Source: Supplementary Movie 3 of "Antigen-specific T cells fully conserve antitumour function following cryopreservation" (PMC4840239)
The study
The authors compare mouse tumour-reactive CD8+ T cells that were frozen during ex vivo expansion and later recovered with T cells that were freshly isolated and cultured continuously. They test activation, killing, cytokine secretion, movement in 3D collagen and behaviour in tumour-bearing mice.

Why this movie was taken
It is the freshly isolated, non-target condition of the 3D movement assay. Effector T cells from GFP-Lifeact x OT-I mice (green; Lifeact labels F-actin), at day 7 after isolation, were mixed 1:1 with EL-4 mouse lymphoma cells labelled with the dye CMTMR (magenta) and embedded in a collagen matrix. These EL-4 cells were not pulsed with SIINFEKL, the peptide OT-I T cells recognise. Single panel: a maximum intensity projection of a confocal stack about 65 µm deep (1.6 µm steps), shown in a box with a grid. One stack about every 20 s for about 1 h; the printed clock reads h:min:s. Scale bar 50 µm.

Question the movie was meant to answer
How do freshly isolated effector T cells behave in a 3D matrix among tumour cells that do not carry their cognate peptide?

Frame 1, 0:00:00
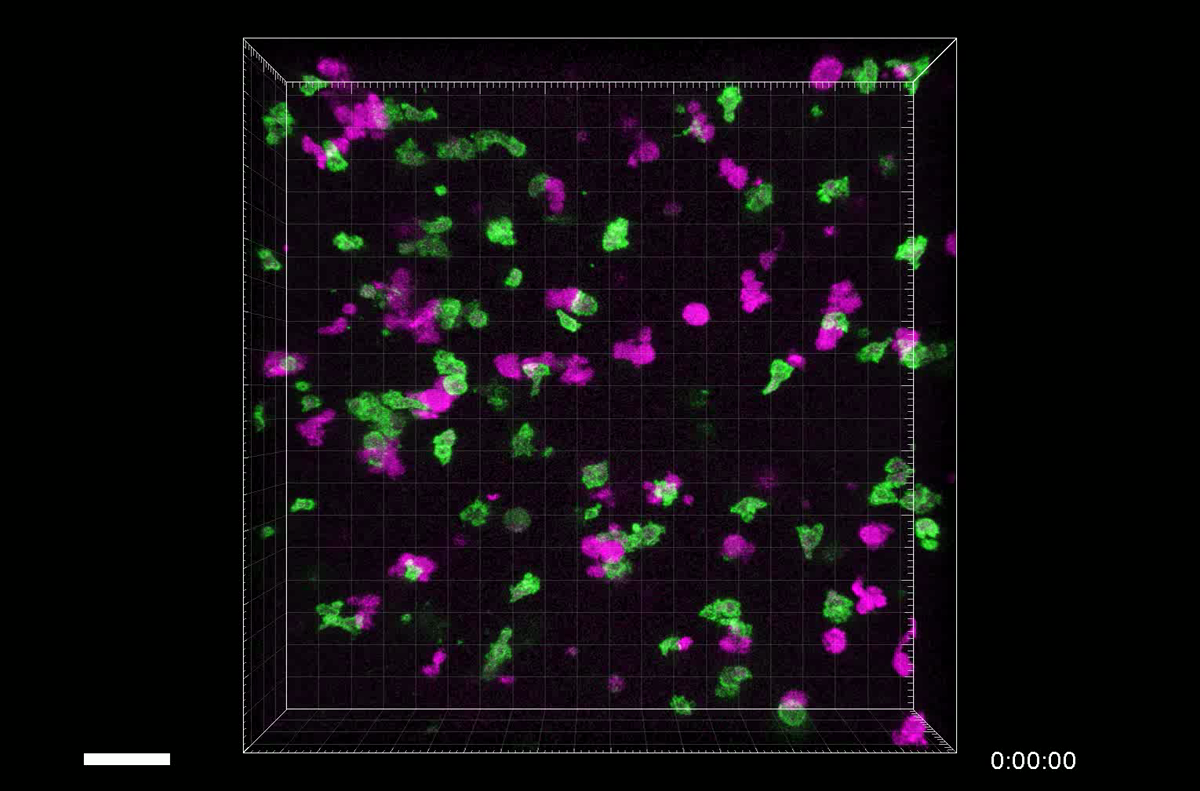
Effector OT-I CD8+ T cells share a collagen gel with EL-4 lymphoma cells, which carry H-2Kb, the MHC molecule their receptor reads, but were not loaded with SIINFEKL. In other 3D work, such T cells crawl in an amoeboid way: actin polymerisation pushes the front through matrix pores while myosin contraction pulls in the rear, with little need for strong adhesion. They scan the cells they meet, and T-cell receptor signalling on cognate peptide normally acts as a stop signal that stabilises a synapse for killing. Here that signal should be missing, so the movie probes whether T cells keep searching and let go of what they touch.

At the start, many T cells already look primed to move. Lifeact outlines an F-actin-rich cortex, and many cells are angular or elongated, some with a broad body and a narrow tail, probably a uropod; a few are rounder. The EL-4 cells range from smooth spheres to lobed forms and clumps, and the lobes alone do not show damage. Several T cells lie against EL-4 cells, some with strong Lifeact signal where they meet, but projection through 65 µm can stack separate cells. One frame cannot tell brief scanning from stable adhesion, or show who is moving.

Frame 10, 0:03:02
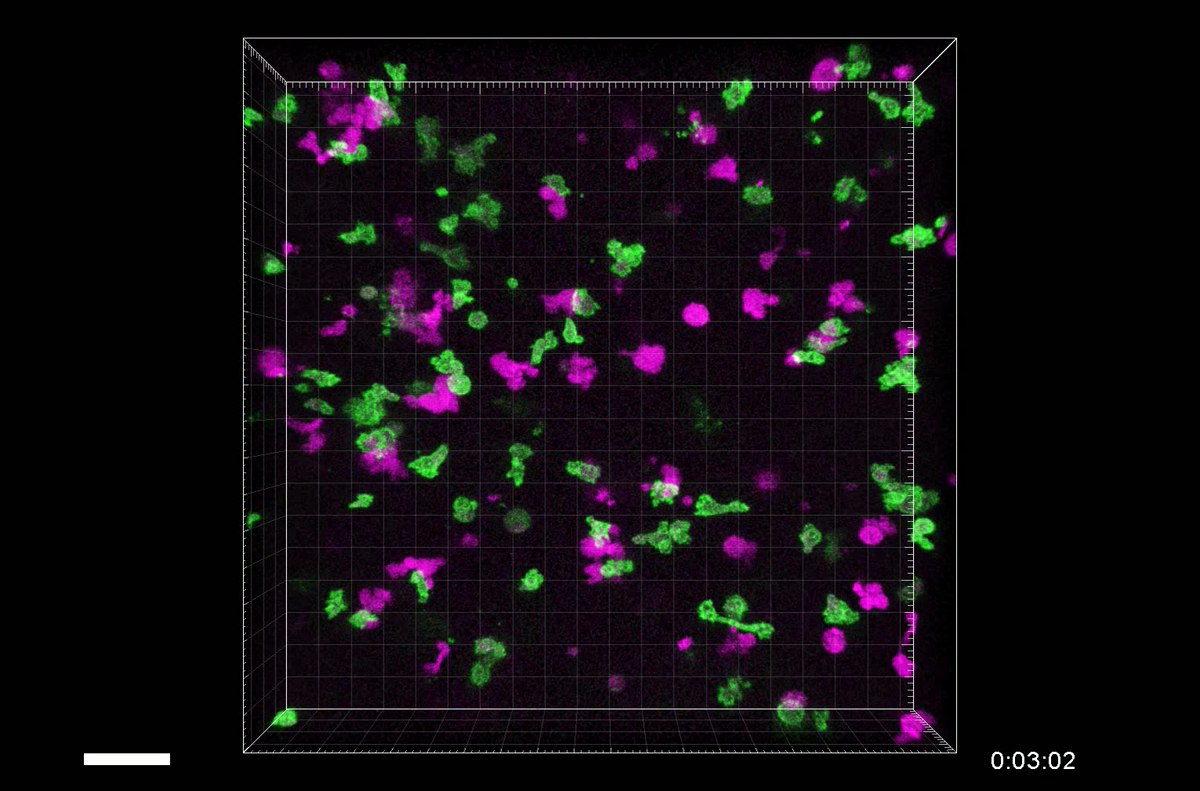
Most T cells are now crawling, and contact with an unpulsed EL-4 cell does not have to stop them. One T cell lying across a pair of EL-4 cells repolarises, pulls its body away while a narrow rear still touches, and is clear by 3 minutes. It covers roughly 15–20 µm in projection, about 5–6 µm/min, which fits actin-driven amoeboid migration. Probably its integrin contacts were weak and, without SIINFEKL, no sustained receptor signal locked them in place.

Release is not universal. Another T cell keeps a Lifeact-rich interface with its EL-4 neighbour throughout, so actin accumulation alone does not prove antigen recognition; adhesion or slow scanning could explain it. Rounded T cells hardly move, while angular ones keep reshaping, supporting the link between polarity and motility. Near the lower edge, two F-actin-rich lobes joined by a thin strand may be one T cell squeezing through a pore, or two touching cells. The EL-4 cells mostly stay put, some remodelling their lobes, with no clear death.

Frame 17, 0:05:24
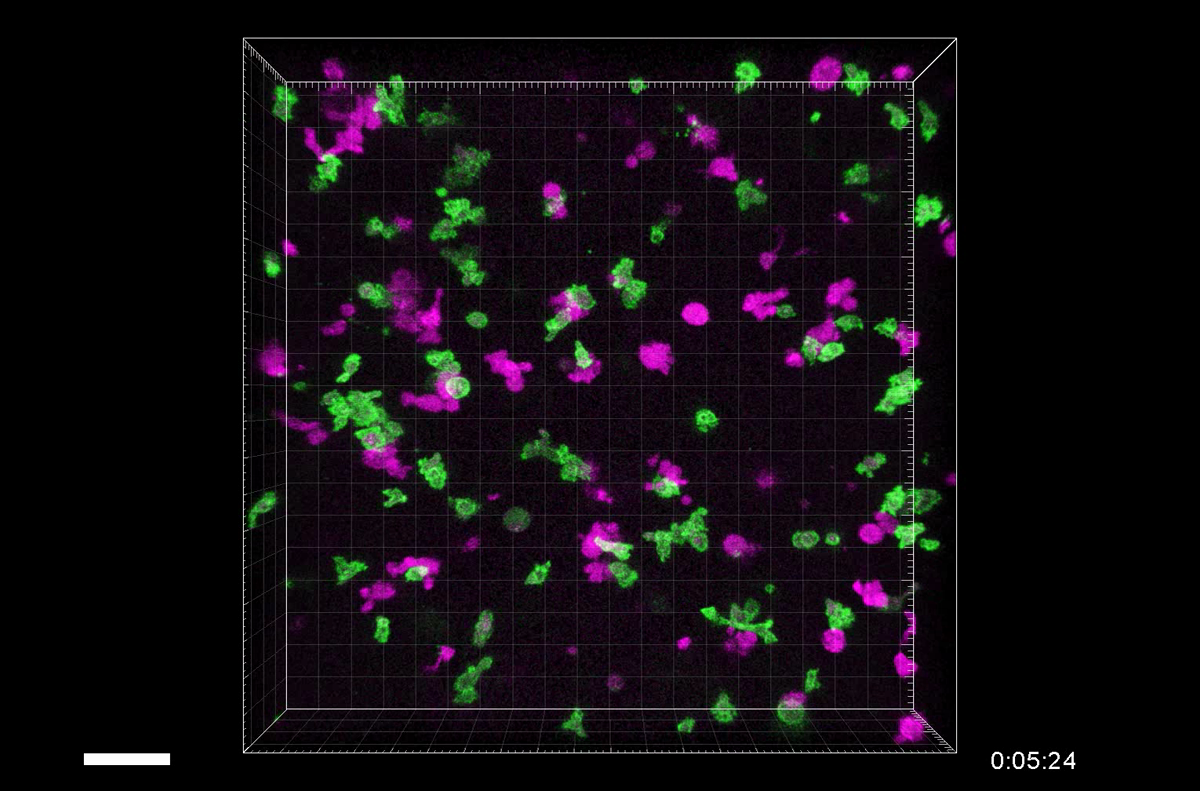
The T cells keep searching, and encounters with unpulsed EL-4 cells begin as well as end. Near the centre, two neighbouring T cells part. One is the T cell that had just left its EL-4 pair, and it goes straight on to the EL-4 cell that already holds the T cell with the persistent Lifeact-rich interface, so release leads to a new contact within minutes. The other, tapered and polarised, reaches a second EL-4 cell. Each covers roughly 16 µm in projection, about 7 µm/min. Elsewhere a T cell drops away from its EL-4 neighbour, again showing that contact is reversible. Another elongates across a lower EL-4 clump without leaving, perhaps scanning its surface. Long contacts therefore coexist with brief ones, and could reflect integrin adhesion or confinement by the gel.

A blurred T cell in an open area becomes sharp, probably by crawling into the imaged depth, so projected speeds miss some movement. The rounded T cells still barely move. The thin strand between the two lower lobes persists, mildly favouring one stretched cell. EL-4 cells reshape but show no clear death.

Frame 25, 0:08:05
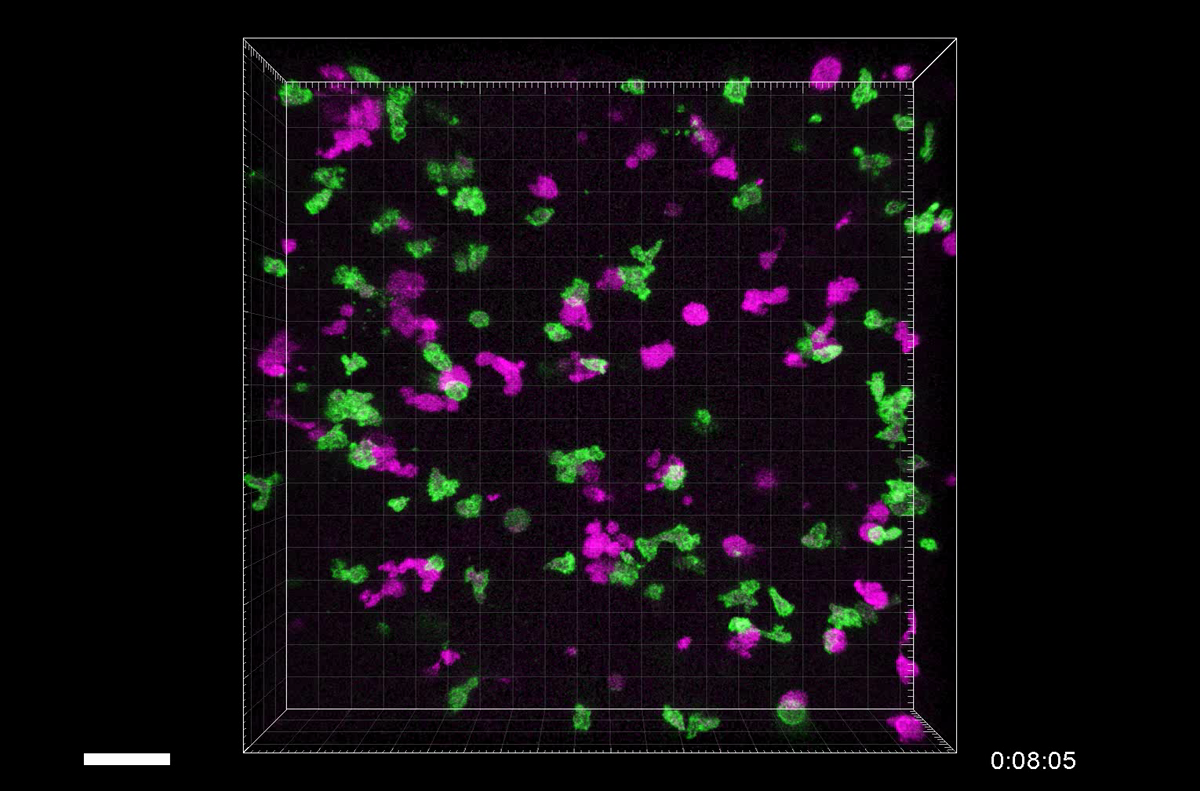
The T cells are still patrolling, and contacts that looked prolonged now prove reversible. The T cell lying over an upper EL-4 cell slides off within about a minute, leaving its former partner intact. At the central EL-4 cell, the recent arrival soon shortens and draws back, while the resident T cell stays attached. The tapered T cell on the second EL-4 cell does not leave; it swings and stretches across the surface, which looks more like scanning than a fixed synapse. The T cell elongated over the lower clump has largely slid off its face, though it may still touch the edge.

One free T cell crawls steadily through the gel, about 27 µm in projection or 10 µm/min, and others gather against fellow T cells, so pauses need not involve tumour cells. The rounded T cells stay put, including one against an EL-4 cell; weak polarity could explain this without antigen. The EL-4 cells reshape, with no clear killing.

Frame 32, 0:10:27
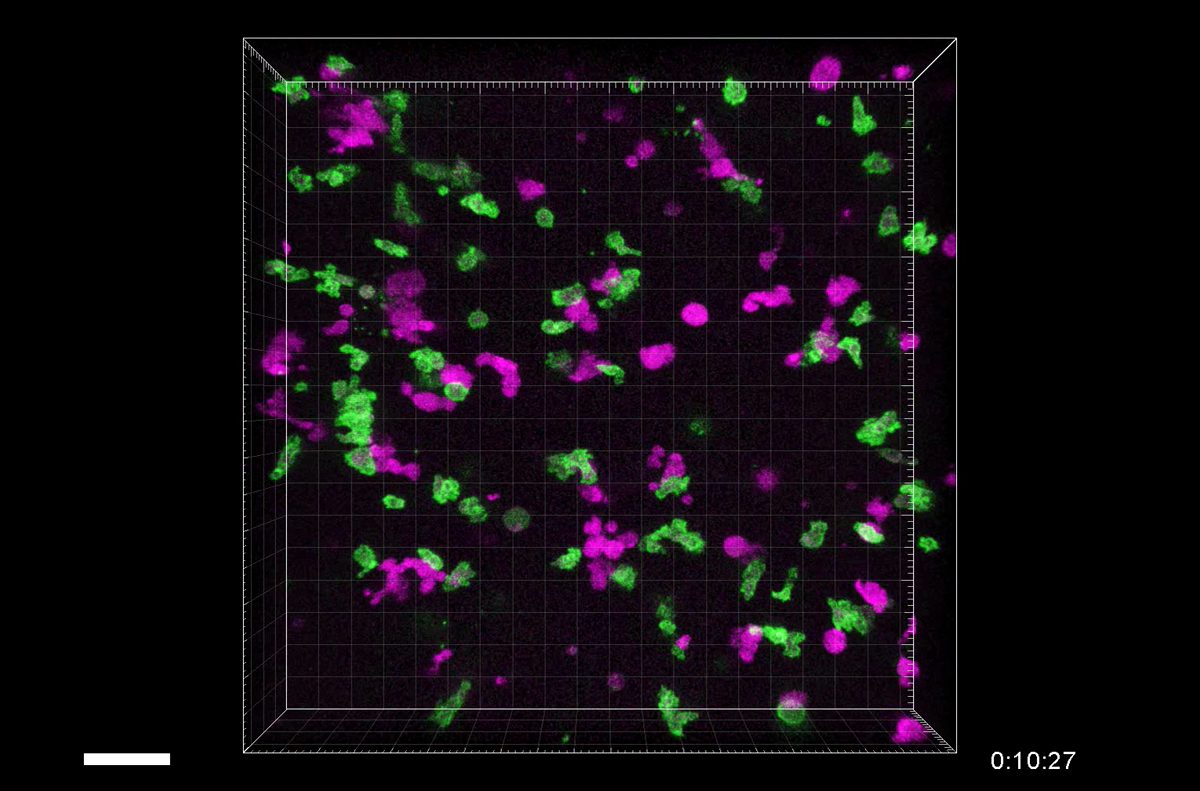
The T cells keep exchanging partners, leaving fellow T cells as well as unpulsed EL-4 cells. One T cell separates from a T-cell cluster and crawls to a lobed EL-4 cell already in contact with T cells, covering roughly 23 µm in projection, about 10 µm/min. Pausing in a cluster therefore did not end its search.

On the EL-4 cells, contacts mostly shift. The T cell covering a lobed EL-4 cell below the centre slides to its lower edge and exposes its face, while the tapered T cell drifts to its partner's margin. This sliding fits weak, renewable adhesions that actin flow can pull across a surface, probably without the receptor signal that would anchor a synapse. On the right, another T cell instead moves over an EL-4 cell and stays, though the projection cannot separate close adhesion from stacking.

The central resident T cell remains attached, and the rounded T cells still barely move. The exposed EL-4 cell keeps its dye and its lobes, with no clear killing.

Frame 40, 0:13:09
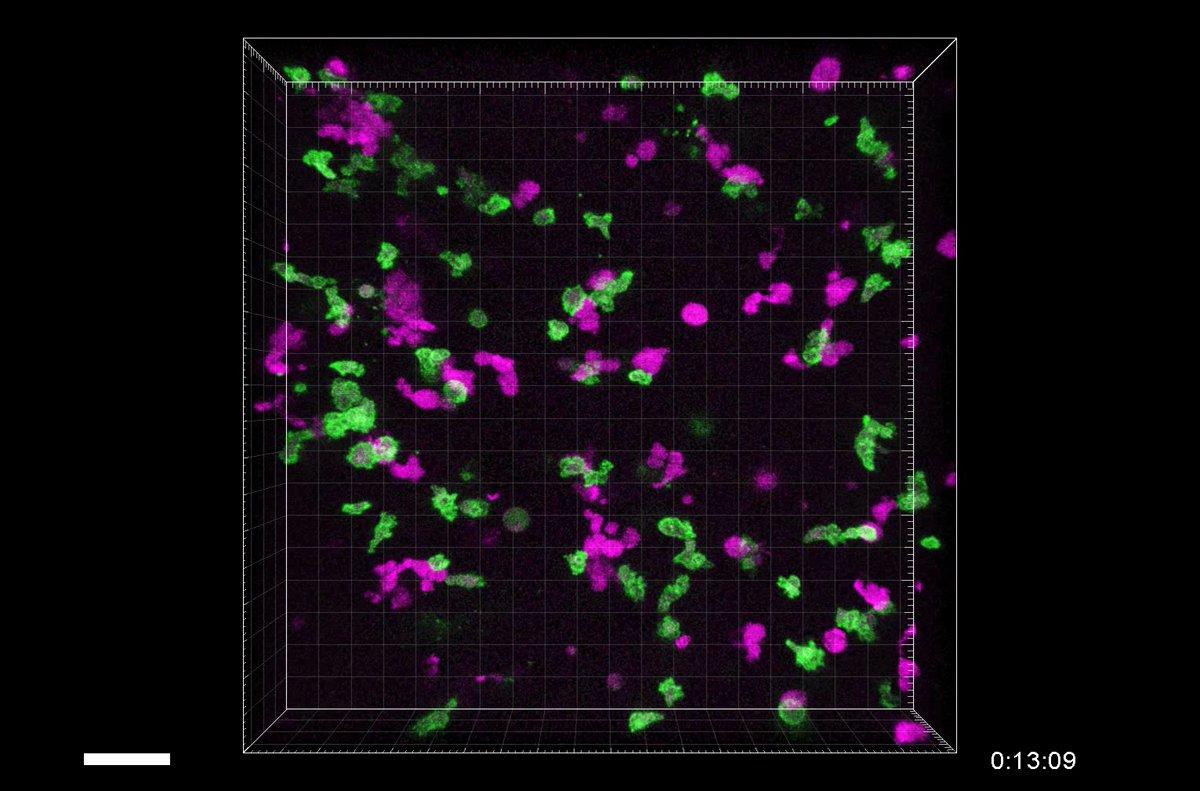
Unpulsed EL-4 cells still fail to hold the T cells, and release can lead straight to another partner. The tapered T cell leaves the second EL-4 cell: it draws into a thin, beaded shape, then rounds up against the neighbouring EL-4 cell, moving about 15–17 µm in projection. The narrowing and re-expansion fit actomyosin squeezing the body through a tight gap in the collagen, though part of it could have tilted out of depth.

In the lower right, another T cell breaks a Lifeact-rich contact within about a minute. Its partner keeps its dye and outline, so actin enrichment here need not mean a stable synapse or a lethal hit. The T cell at the edge of the lobed EL-4 cell below centre is a weaker case of release: it shrinks and fades in place over about two minutes instead of crawling aside, so it probably left the imaged depth. The EL-4 face it uncovers keeps its dye.

The central resident stays attached, and the rounded T cells stay put. Beside the left T-cell cluster, a Lifeact ring now overlaps an EL-4 lobe; close adhesion, stacking or transfer of tumour material are all possible.

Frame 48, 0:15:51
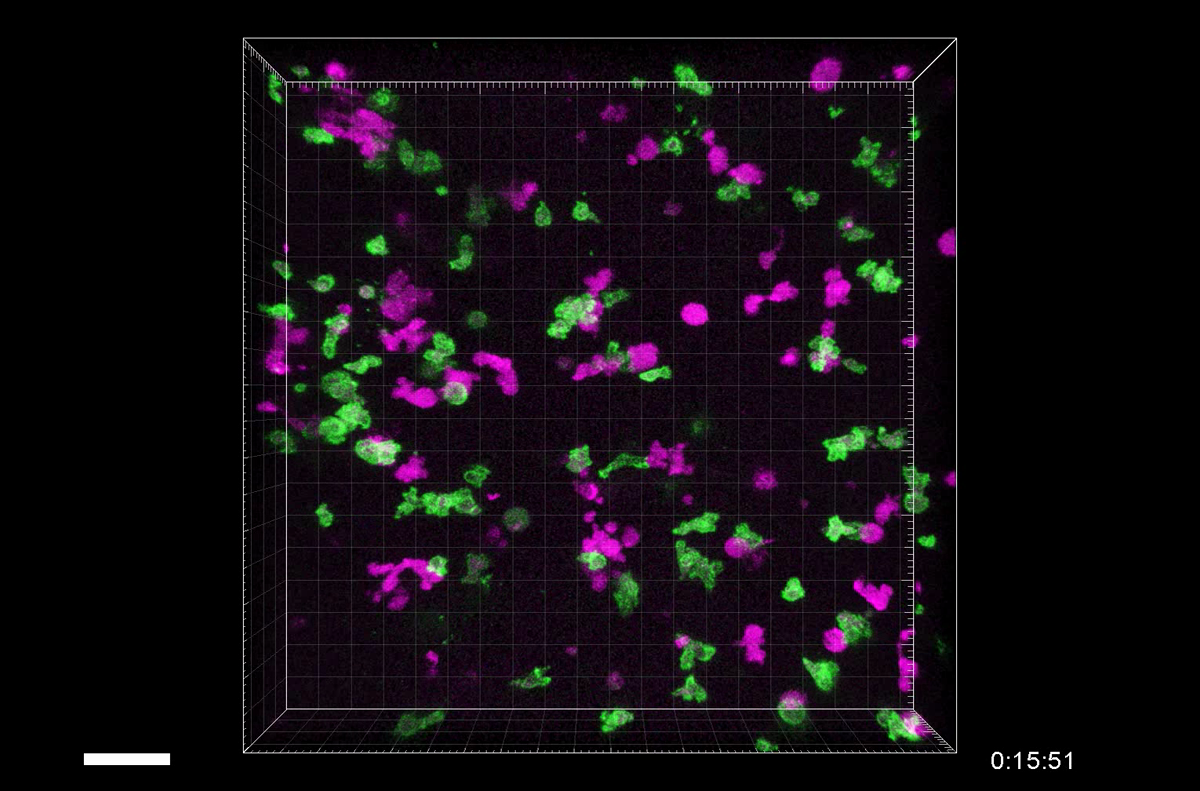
The T cells redistribute between tumour and T-cell contacts, and crowding onto an unpulsed EL-4 cell does not settle into a stable arrangement. At the central EL-4 cell, neighbouring T cells converge within about a minute and cover much of its face, then shift toward one side and uncover part of it. Its dye signal remains. The resident can no longer be followed individually, so whether its original interface survived is uncertain.

Below, one T cell leaves its T-cell neighbour and stretches into a thin body whose front reaches a lobed EL-4 cell about 20 µm away, roughly 8 µm/min. Front extension probably outpaces rear retraction in a narrow collagen gap. To the left, another T cell crawls to join two fellow T cells, so homotypic contacts form too.

On the right, a T cell draws back from an EL-4 face, exposing an intact target. The overlap beside the left cluster persists, favouring adhesion or stacking over a passing contact. Rounded T cells stay put, and no clear killing appears.

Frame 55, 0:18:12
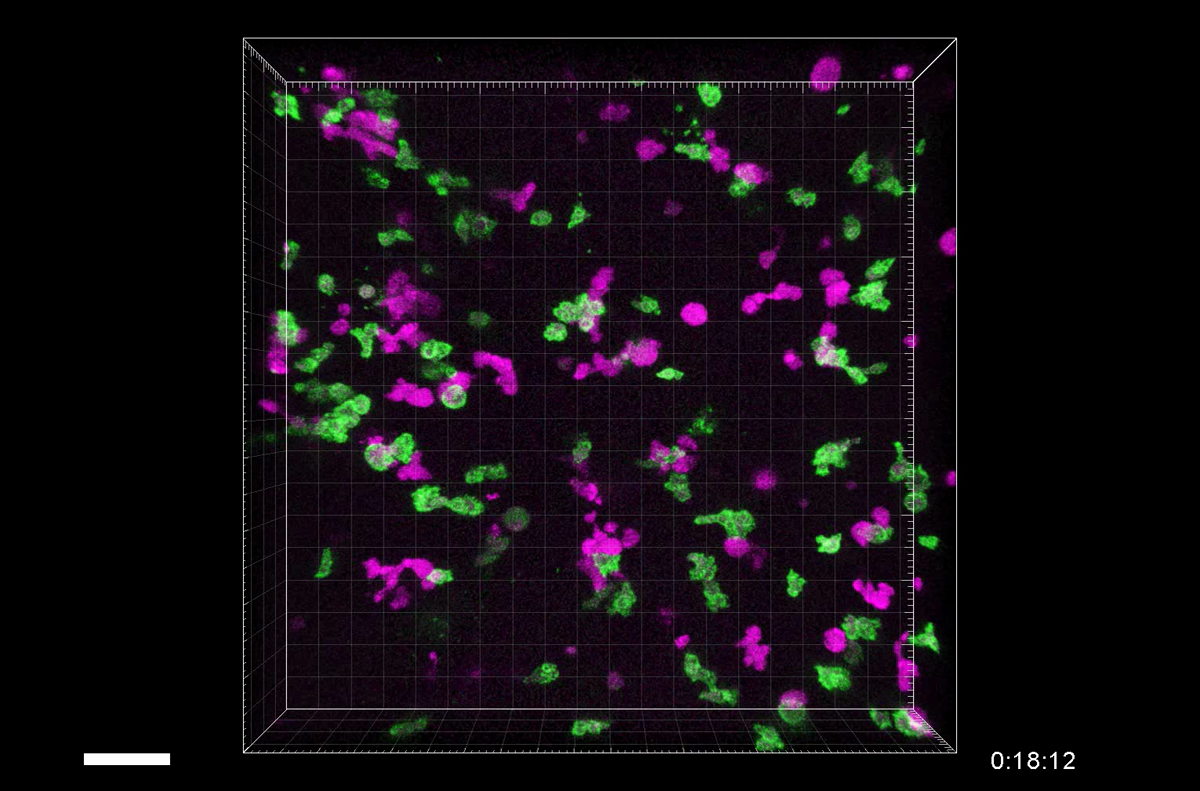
The T cells complete whole crawling cycles and keep treating unpulsed EL-4 cells as surfaces to cross rather than targets to hold. The stretched T cell whose front had reached a lobed EL-4 cell now brings in its rear, roughly 25 µm in projection, and its body comes to lie across that cell. This supports the earlier reading that front extension had outpaced rear retraction; myosin contraction probably supplied the catch-up. A second T cell emerges beside the same EL-4 cell, probably from another depth.

At the central EL-4 cell, one T cell leaves its neighbours and moves off about 16 µm at 7 µm/min, while others remain. On the right, a T-cell shape bridging to an EL-4 cell resolves into a detached compact cell and Lifeact signal that passes over the EL-4 face to its far side, probably two T cells, one crossing and one released. Homotypic pairs also form and split. The uncovered EL-4 cells keep their dye and outlines, with no clear killing.

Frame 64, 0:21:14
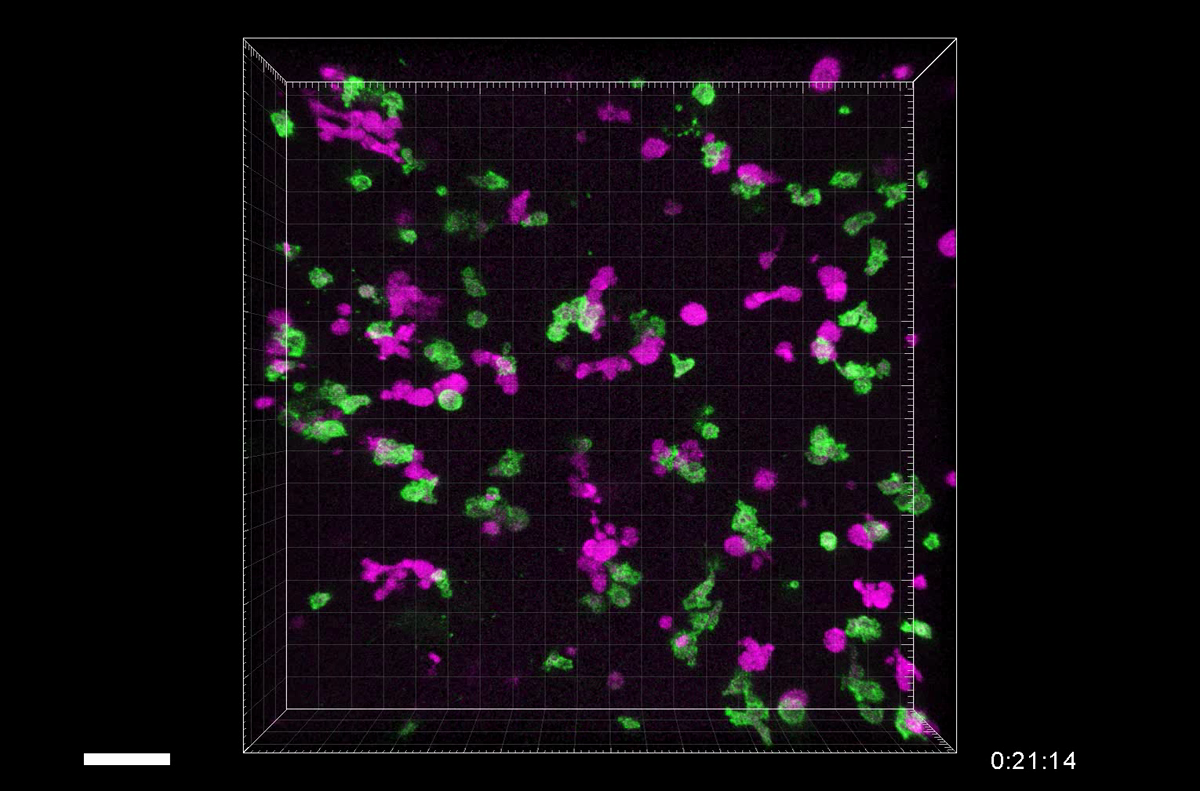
Crossing an unpulsed EL-4 cell again ends in release rather than capture. The T cell lying over the lobed EL-4 cell below centre slides off its face within about 1.5 minutes and joins a neighbouring T cell at the lower margin, leaving the EL-4 cell with its dye and lobes. On the right, a T cell pulls away from its partner while a thin Lifeact strand trails behind, probably a uropod whose last adhesions have yet to let go; the remaining Lifeact overlap on that EL-4 cell may be a second T cell.

Other contacts persist or form. Beside a rounded EL-4 cell right of centre, what looked like one broad T cell retracts its tail and then resolves into two, one of which spreads onto the EL-4 face, so this longer contact is shared and still mobile. Another crawls onto a small dye-bearing EL-4 body, where close contact or uptake look alike. A free T cell shrinks to a dot within about a minute, most likely by leaving the imaged depth, though fragmentation is not excluded. No clear killing appears.

